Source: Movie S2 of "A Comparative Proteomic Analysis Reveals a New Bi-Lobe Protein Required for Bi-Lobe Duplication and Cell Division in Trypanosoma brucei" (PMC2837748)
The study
The authors look for proteins tightly associated with the flagellum of the single-celled parasite T. brucei, and use tetracycline-inducible RNA interference to test what one of them, the leucine-rich repeat protein TbLRRP1, does in the cell.

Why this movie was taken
It is one of five sample movies used to track individual cells: an uninduced control and cells at 24, 48, 72 and 96 h of RNAi induction. This one shows procyclic (insect-stage) 29.13 cells carrying the TbLRRP1-RNAi construct, 24 h after induction. Cells were diluted in fresh medium to about 100,000 per ml, and 10 µl was loaded into a hemocytometer, a counting chamber with a ruled grid. Single panel, transmitted light, 20x NA 0.4 objective; no fluorescent marker, grey levels only. One image about every second for 1 min (60 frames); the clock is printed in yellow at top left. Scale bar 50 µm (red).

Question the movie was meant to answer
How do individual cells move, if at all, over one minute at this time after induction?

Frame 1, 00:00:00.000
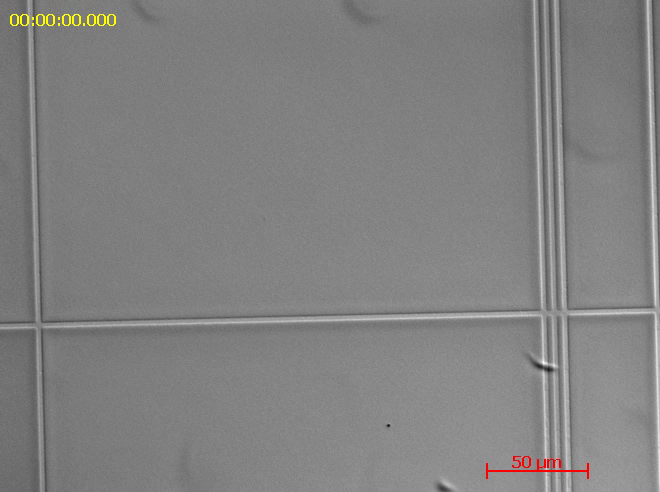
Each procyclic trypanosome is a slender, self-propelled cell built around one flagellum. The flagellum emerges from a pocket near the posterior end and runs forward attached along the body, with a short free tip at the anterior. In wild-type cells, dynein-driven bending of the 9+2 axoneme, reinforced by the paraflagellar rod, usually travels from tip to base and pulls the cell along flagellum tip first. Reversed, base-to-tip beats help it tumble and reorient [PMC9536576]. Before dividing, the cell builds a new flagellum beside the old one, so motility, flagellar assembly and division are linked.

RNAi has been depleting TbLRRP1 for 24 h, probably only two or three divisions. Residual protein and flagella built before induction may therefore still support swimming, and the movie tests whether they do.

The cells are sparse and separate, so each should swim without contact. One lies in focus across the closely ruled lines, a gently curved body about 17 µm long in projection, and another lies partly cropped at the lower edge. Fainter arcs near the top, at the right and at lower left are probably cells at other depths, since the chamber is far deeper than a cell. The curvature fits a flexible body with an attached flagellum, but one still cannot show whether that flagellum is beating.

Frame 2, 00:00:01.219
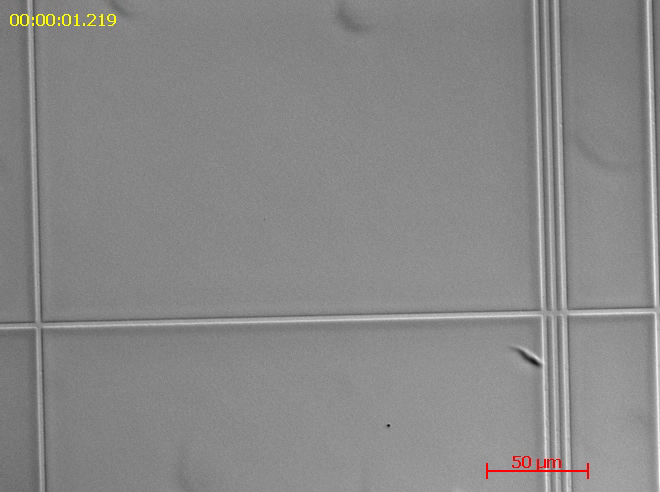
The in-focus trypanosome is swimming, so its flagellum is still generating propulsive force 24 h into RNAi. Its body advances about 7 to 8 µm in 1.2 s, a net speed near 6 µm/s. Uninduced procyclic cells in another study averaged a net velocity of about 4.6 µm/s [PMC9536576], so this pace is not obviously slow. The thin, tapered end leads; it is probably the anterior, flagellum-tip end, which would fit tip-to-base beating, although one-second sampling skips many beats and cannot show wave direction.

The body also changes from a single curve to a straighter, slightly sinuous form, as expected when bending of the attached flagellum deforms the cell. The out-of-focus cells near the top shift by different distances, while the arc at lower left barely moves, which argues against uniform fluid drift. The cell at the lower edge has all but left the view. Residual TbLRRP1 or flagella built before induction could explain this motility, but whether the cell can hold a course remains open.

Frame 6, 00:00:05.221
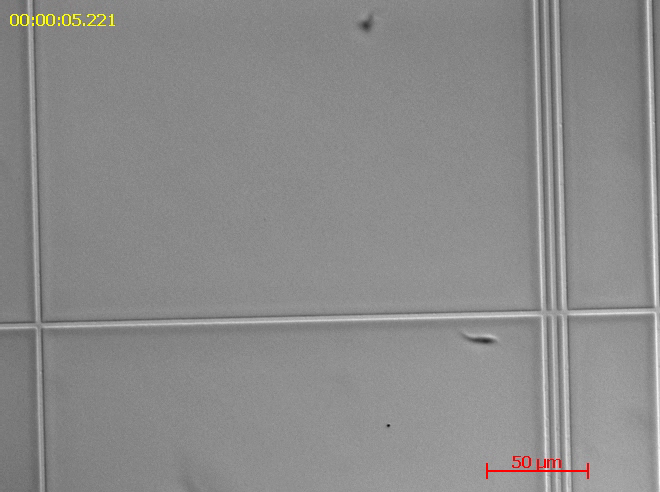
The in-focus trypanosome keeps swimming on a nearly straight course, so its flagellum is not just twitching: successive beats add up to net propulsion. It covers about 25 µm in 4 s, roughly 6 µm/s, advancing 5 to 8 µm in each one-second step without a pause or reversal. The same thin end leads throughout, supporting sustained tip-to-base beating, though the waves themselves are not resolved. The body swings by about 30° and passes from sinuous to hooked to flatter while its path deviates little, probably because we catch different phases of beating and body rotation.

The upper cell moves only about 9 µm sideways but changes from a blurred arc to a compact, sharper form with a thin extension. It is probably changing depth or tilting toward the optical axis, so its projected speed may underestimate its motility. The cell on the right moves out of view in another direction, further evidence against shared flow. Any TbLRRP1 loss so far has not abolished directional swimming in the tracked cell.

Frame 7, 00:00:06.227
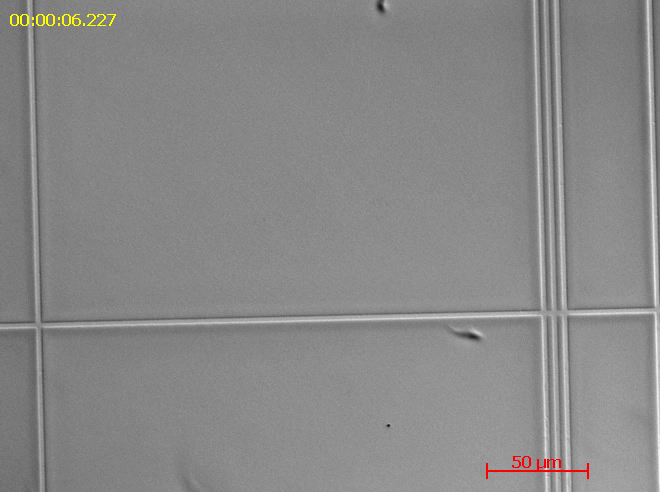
The tracked trypanosome keeps swimming thin end first, advancing about 7 µm in this second, so its flagellum is still delivering steady thrust with no stall or reversal. Its flattened body begins to tilt back by roughly 5 to 10°, and its thicker trailing part bends differently. This probably reflects another phase of flagellar bending and body rotation, because the path itself hardly changes.

The upper cell, which had shifted only slightly sideways before, now moves roughly 10 to 12 µm toward the edge of the view, in the direction its thin extension had pointed. That fits flagellum-tip-first swimming and supports the earlier suspicion that its projected speed underestimated its motility, although a blurred, partly cropped outline makes this estimate rough. Its heading differs from the tracked cell's, so flow cannot explain both.

The cell at lower left again stays nearly in place. Motility therefore varies between cells, but whether that reflects uneven knockdown, ordinary variation or movement in depth is unknown.

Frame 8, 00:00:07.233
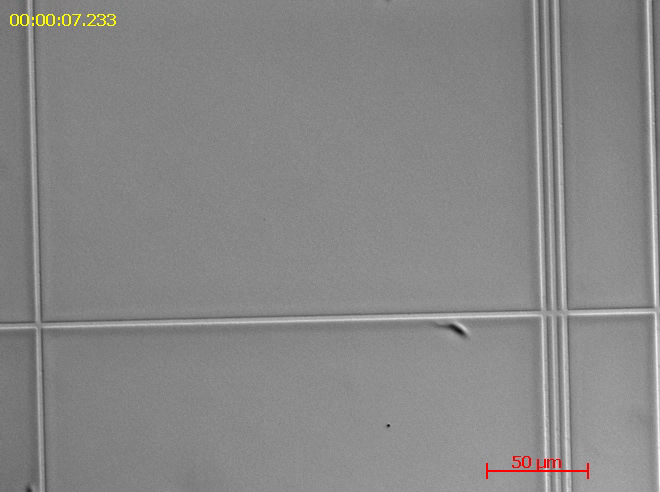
The tracked trypanosome keeps swimming thin end first, covering another 6 to 8 µm in this second, so its flagellum holds the same thrust seven seconds in. The thick trailing part now slants steeply while the thin front has swung nearly in line with the path, putting a bend between them. The body is probably passing through another phase of beating and rotation, since the front keeps its heading; one frame per second cannot show the wave itself.

The upper cell has almost entirely left the view, continuing in the direction it took before. The faint lower-left cell, which has barely moved until now, dims, but a weak trace of it remains in the same place. It has therefore probably tilted, bent or shifted in depth without swimming away, and its motility stays unresolved. Another cell has just entered at the lower-left corner, too far away to be the same one, so cells are still moving through the field.

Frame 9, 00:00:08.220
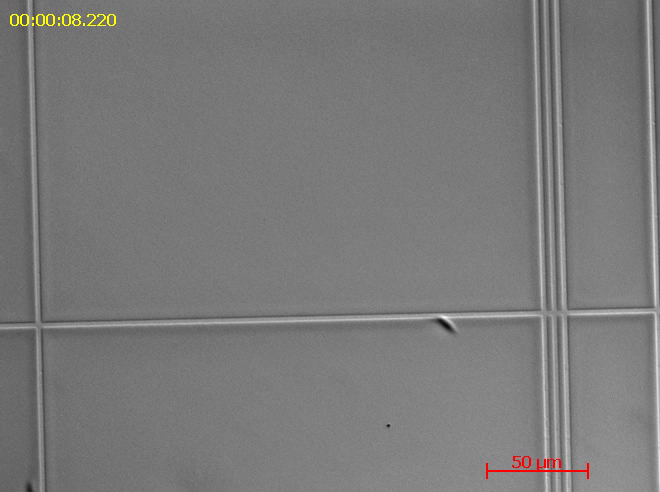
The tracked trypanosome is still being driven forward by its flagellum, advancing another 6 to 7 µm in this second, so propulsion continues at about the same net speed eight seconds into the recording. The thick trailing part remains oblique to the path, perhaps slightly steeper than before. This is probably another sampled phase of bending and body rotation, as the cell's displacement shows no abrupt turn. The thin front now overlaps the ruled line and cannot be traced, so its apparent loss says nothing about the flagellum, and we cannot tell whether the bend between front and rear persists.

The upper cell has now left the view completely. The cell at the lower-left corner moves only about a micrometre and stays partly cropped, in contrast to the tracked cell. It may be pausing, reorienting or swimming in depth; one interval cannot separate these from a motility defect.

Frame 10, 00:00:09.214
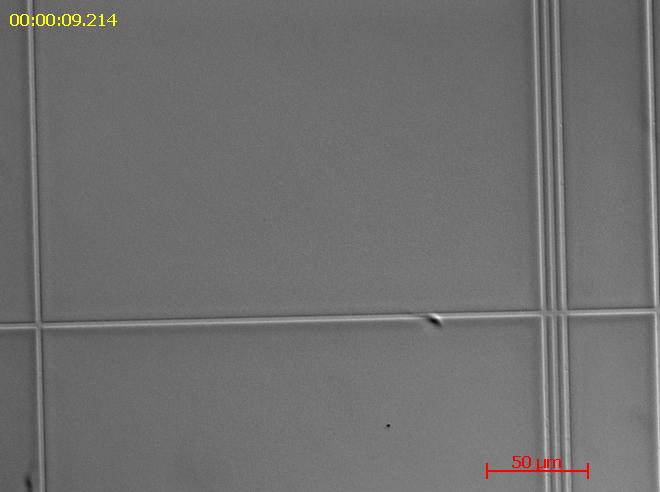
The tracked trypanosome's flagellum still delivers steady thrust, carrying the cell another 6 to 7 µm along the same course with no stall or reversal. The thick trailing part now lies somewhat less steeply to the path than a second ago and looks shorter, probably because bending and rotation have changed its projection, though the ruled line hides part of it. A thin trace reappears ahead of it along the line. This is probably the front of the cell, nearly in line with the path, so the bend between front and rear seems to persist in milder form.

The lower-left cell now shows more of its body, having advanced about 3 to 4 µm into the field with a faint, narrow end foremost. This weakens the earlier suggestion that it was pausing. It is probably also swimming, on a different heading from the tracked cell, but its blurred, partly cropped outline makes its speed uncertain.

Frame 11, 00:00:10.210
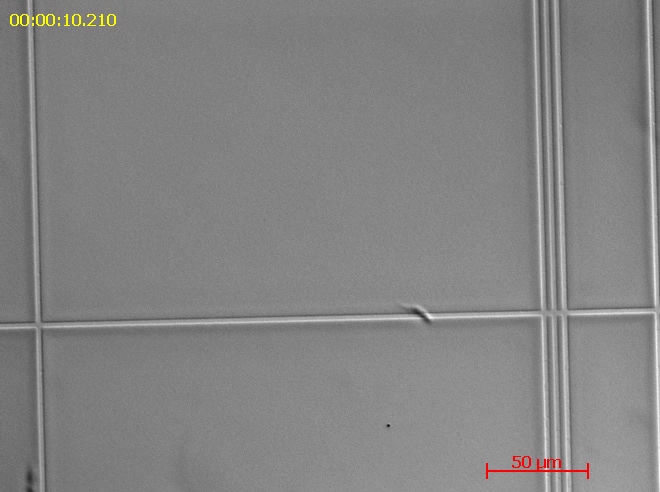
The tracked trypanosome keeps swimming, its flagellum carrying the cell body another 5 to 7 µm in this second, so thrust has now lasted ten seconds without a visible stall or reversal. Its thin front has come clear of the ruled line and still leads, confirming that its earlier disappearance was only overlap. The body again spans roughly 18 µm in projection, with a steep rear, an arched middle and a flatter front. This sinuous form fits bending along the attached flagellum, and the shorter look a second ago was probably part overlap and part projection. The front now points slightly to one side of the previous path, but one step cannot separate a small course change from the swing of a beat.

The lower-left cell moves only about 2 to 3 µm further into view, its blurred outline now broken into two dark patches, probably from bending or tilting. It appears active, though its net progress is slower than the tracked cell's.

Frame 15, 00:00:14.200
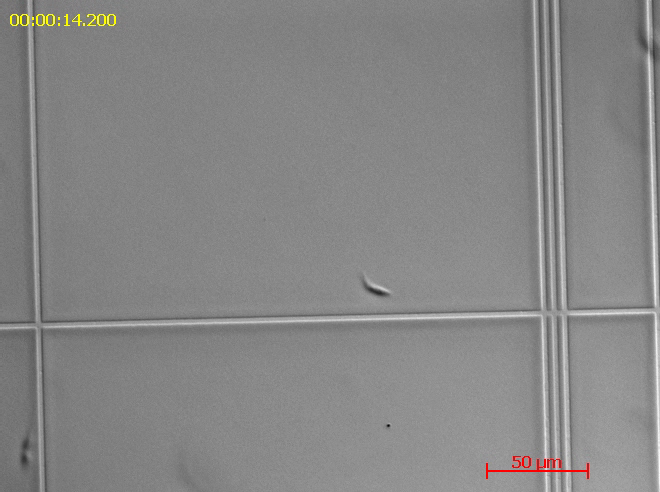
The tracked trypanosome keeps swimming thin end first, its flagellum carrying it about 25 µm in 4 s, or 5 to 7 µm each second, without a pause or reversal. The cell has cleared the ruled line, and its path bends gently away from it, by less than 10°, a heading it holds over these steps. The front at ten seconds had pointed slightly to the other side, so that pose was probably a swing of the beat and did not foreshadow the course change. Meanwhile its body passes from a hooked arch through a straighter form to the opposite curve, with the front now swung outward. Alternating bends, body rotation or both could produce this reversal, and each requires an active flagellum.

The lower-left cell's leading end advances roughly 16 µm, unevenly, with its narrow end still foremost, so it is clearly motile though slower in projection. Another blurred cell enters at the right edge. At 24 h of induction, directional swimming persists in at least these two cells.

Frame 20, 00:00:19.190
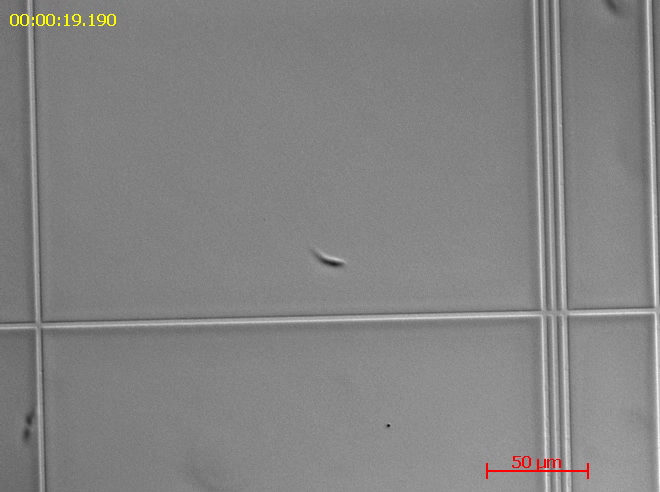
The tracked trypanosome holds the slightly altered course it took up earlier, confirming a lasting, gentle change of direction and not a swing within one beat. Its flagellum carries it about 26 µm in 5 s, thin end first, but thrust is less even than before: the cell makes only about 4 µm/s for the first two seconds, then recovers to roughly 6. A brief change in beat or a tilt in depth could cause this dip, and neither implies a failing flagellum. The sharply bent front opens into a shallower curve that stays on the same side at every sample, so no further reversal of bending is caught; faster waves would be missed.

The lower-left cell advances about 13 µm, nearly stalling early on and then moving on at 4 to 5 µm/s, so its slowness is intermittent. The right-hand cell travels about 25 µm toward the upper edge. Three cells now show sustained movement at 24 h, so any TbLRRP1 loss has not abolished motility in them.

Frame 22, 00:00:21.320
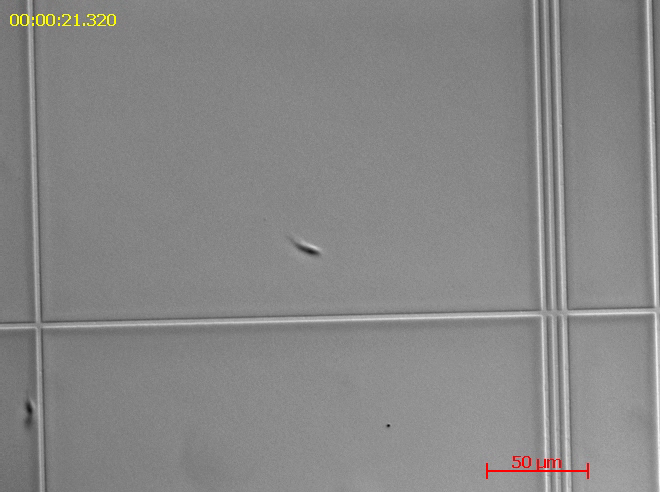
The tracked trypanosome's flagellum has settled back into even thrust, carrying the cell about 6 µm in each of these two steps along the same oblique course, thin end first. The earlier slow spell was therefore temporary, which argues against a progressive loss of propulsion over these seconds. The body flattens from a shallow curve toward a nearly straight form while its front becomes fainter. The front probably tilts out of the focal plane as the body rotates and bends, since continued thin-end-first progress argues against loss of flagellar activity.

The lower-left cell moves forward about 3 to 4 µm in each step as its two dark patches draw into a more compact outline. It therefore keeps swimming at a modest, fairly even pace without another stall, and tilting or swimming in depth could make that pace look slower than it is. The cell at upper right leaves across the top edge, completing the path it was already following.

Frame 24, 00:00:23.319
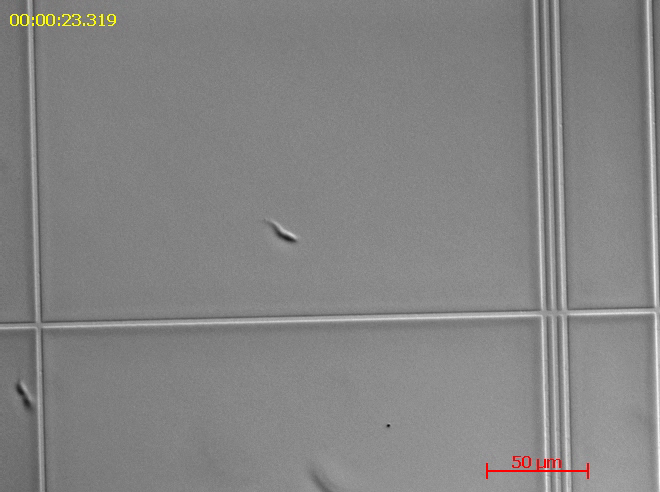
The tracked trypanosome's flagellum keeps up its thrust, carrying the cell about 13 µm in two seconds, thin end first and on the same oblique course. The faint front returns as a sharp, thin tip while the nearly straight body becomes sinuous. This supports the earlier reading that the front had tilted out of focus and not lost activity. The renewed bend fits a beating attached flagellum, although its waves remain unresolved.

The lower-left cell moves on by about 5 µm and then 3 µm, and its compact outline lengthens and tilts away from the ruled line. The compact form was probably at least partly the cell tilted toward the optical axis, and its flagellum continues to drive it.

Another, out-of-focus cell enters from the lower edge, its leading end advancing roughly 10 µm in one second. Blur and bending make that a poor speed estimate, but it is probably swimming too. Motility at 24 h is thus not confined to the tracked cell.

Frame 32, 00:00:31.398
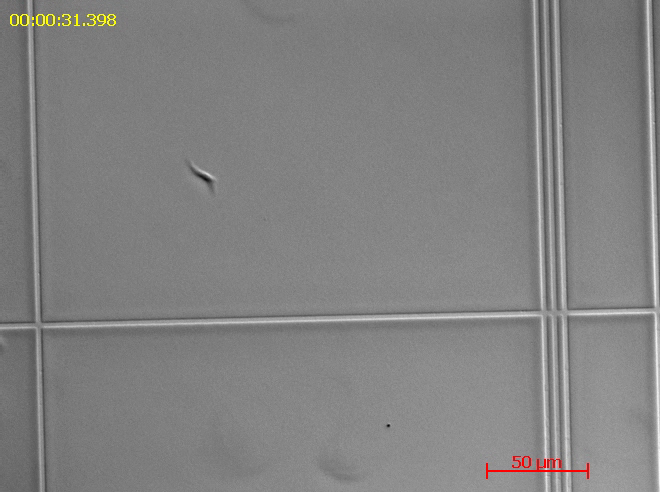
The tracked trypanosome's flagellum sustains forward thrust for another eight seconds, carrying the cell about 48 µm thin end first, or 6 µm/s on average. Steps of roughly 4 to 6 µm/s end in a jump of about 12 µm in 1.1 s, when the path also steepens by nearly 20° and the rear hooks aside. This may be a faster beat spell or a turn bringing more motion into the focal plane; one step cannot decide. The body passes through arched, flatter and sinuous forms, as expected with active bending and rotation.

The lower-left cell moves at nearly 5 µm/s while fully visible, narrow end foremost, then swims out across the edge. Its early stop-and-go behaviour was therefore not persistent. Another blurred cell comes in from the top edge and moves steadily inward, so it is probably swimming too.

The blurred cell at the lower edge repeatedly changes curvature but makes little net progress, so my earlier reading of it as swimming into the field was too strong. It is probably reorienting, tumbling or moving in depth. Without a control, this cannot be attributed to TbLRRP1 loss.

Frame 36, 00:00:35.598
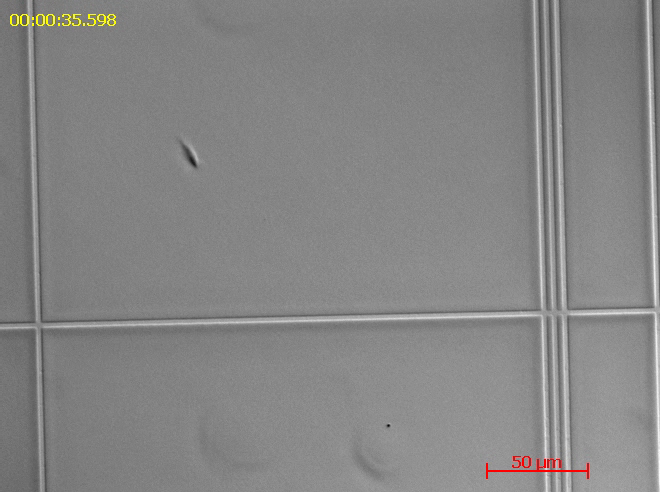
The tracked trypanosome briefly loses forward progress, reorients and then swims off on a steeper course, so its flagellum can resume thrust after a near stall. The cell advances only about 1 to 2 µm in each of the first two seconds. During the first, its thin tip hardly moves and the front bends sharply while the rear hook straightens out. The body then straightens, lying about 25° off its earlier orientation, and moves thin end first at nearly 4 µm/s, still slower than before. This supports the turn suspected in the last note. In wild-type cells, base-to-tip beats can produce such pauses and turns; that may be happening here, but a brief change in bend or swimming in depth would also fit.

The blurred cell at the lower edge still changes curvature but now shifts to one side, while the blurred cell near the top moves the opposite way, so flow cannot explain both. One recovered pause is not evidence of a TbLRRP1 defect.

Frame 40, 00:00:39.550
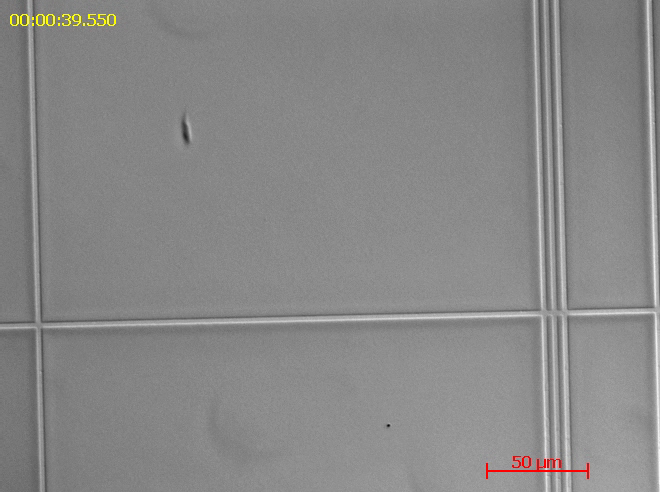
The tracked trypanosome has not yet finished reorienting, so the steeper course of a few seconds ago was only a stage in a longer turn. Its body advances just 3.4 and then about 2 µm per second over roughly three seconds. Meanwhile the thin front bends away from the body axis, the rear then swings round behind it, and the cell briefly points beyond its final heading before settling about 25° from where it started this interval. With the body realigned, it moves about 6 µm in the last second, thin end first, on a course turned by about 60° from the one it held before it slowed.

The flagellum therefore probably remained active through the pause but bent the cell without driving it far. Reversed or irregular beating would fit, and wild-type cells also pause and tumble occasionally when the beat switches to base-to-tip [PMC9536576]. Tip-to-base beating with a strong anterior bend would fit as well; the sampling cannot separate them. Recovery to its usual pace again argues against lasting loss of thrust at 24 h.

The blurred cell at the lower edge slips mostly out of view, while the upper one shifts roughly 20 µm in another direction. The faint, deep arc at lower left steepens but travels only a few micrometres.

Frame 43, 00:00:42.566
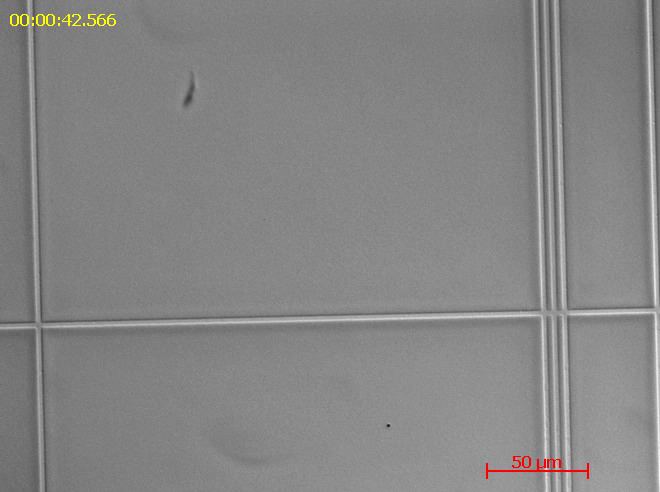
The tracked trypanosome is back to full propulsion after its turn. Its flagellum drives it about 19 µm in 3 s, an even 6 to 7 µm each second, thin end first. Three matching steps confirm that the fast step ending the last note was a real recovery and that the pause left no lasting loss of thrust.

The thick rear swings across the path as the body bows, then the body partly straightens, with its axis about 20° from where it began. The path veers only slightly, so this is probably mostly bending and rotation during swimming, and not another turn. The cell also loses some contrast, probably because it is drifting out of focus.

The faint lower-left cell's arc flattens from steep to shallow with little net movement, so it may be bending or tilting. The upper blurred cell slows, creeping only about 5 to 7 µm in these 3 s.

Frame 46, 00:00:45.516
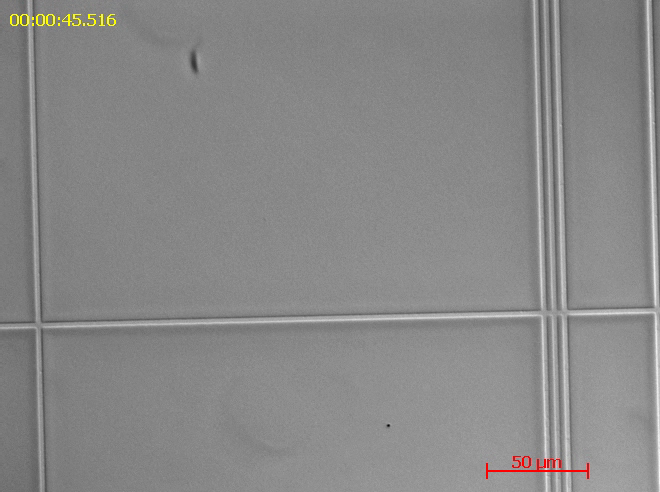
The tracked trypanosome's flagellum keeps driving it thin end first. Its body advances about 5 to 6 µm in each of the first two seconds and roughly 4 µm in the third, so the recovered thrust has now lasted several seconds after the turn. The thin front fades while the thick part shortens, darkens and, in the last second, swings about 20° to the other side. The body is probably bending and rotating with its front tilted out of focus, as happened earlier without loss of thrust. Whether this starts another turn is unclear.

The upper blurred cell's arc now lies close to the tracked cell's front. The two are in different focus, so this is probably overlap in depth, with no evidence of contact.

The lower-left cell's arc fades, broadens and shifts roughly 10 µm. It is probably moving further from focus as it bends, making my earlier suggestion that it was less motile weaker, although blur prevents a reliable speed estimate.

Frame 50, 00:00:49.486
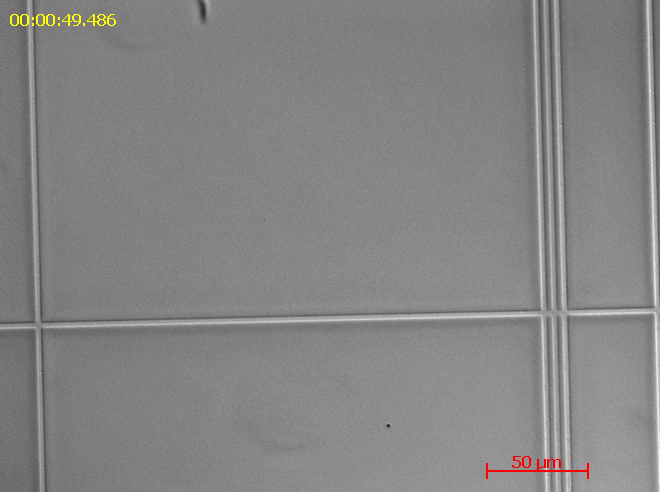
The tracked trypanosome's flagellum keeps up its thrust right to the edge of the view, carrying the cell about 25 µm in 4 s, or roughly 5 to 7 µm each second, with no stall or reversal. The body swing I flagged as a possible new turn was probably just a phase of bending and rotation, because the path stays nearly straight as the body straightens and then tilts back the other way. At the end its visible part is curved and sharper, which fits renewed bending in the focal plane, but the front is cropped and cannot be judged.

The upper blurred cell's arc flattens and shifts roughly 15 µm away, while the tracked cell passes without an obvious deflection. This supports overlap in depth and not contact.

The lower-left cell's arc fades further as it shifts about 10 µm or less. It is probably moving deeper out of focus, so its motility stays unresolved.

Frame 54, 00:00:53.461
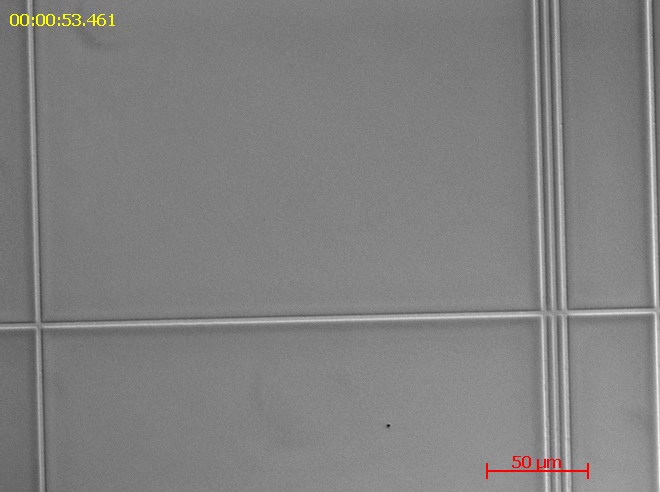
The tracked trypanosome's flagellum carries it out of view in about two to three seconds. Its trailing end advances roughly 6 µm in the first second and about 4 µm in the next before disappearing, with no backward movement. This one cell has therefore stayed motile for over 50 s, interrupted only by brief slow spells and one recovered turn, so any TbLRRP1 depletion at 24 h has not abolished its swimming. Residual protein or older flagella could explain that; a knockdown level is not shown.

The upper blurred cell moves about 13 µm in 4 s, unevenly, while its arc steepens. It is probably swimming and reorienting at another depth.

The lower-left cell's shallow arc gives way to a steeper one along its other side. The cell is probably bending or rotating far from focus. Its whole outline has also crept roughly 30 µm in one direction over the past 23 s, so its small shifts do add up, but at little over 1 µm/s this could be weak swimming, swimming in depth or slow local drift.

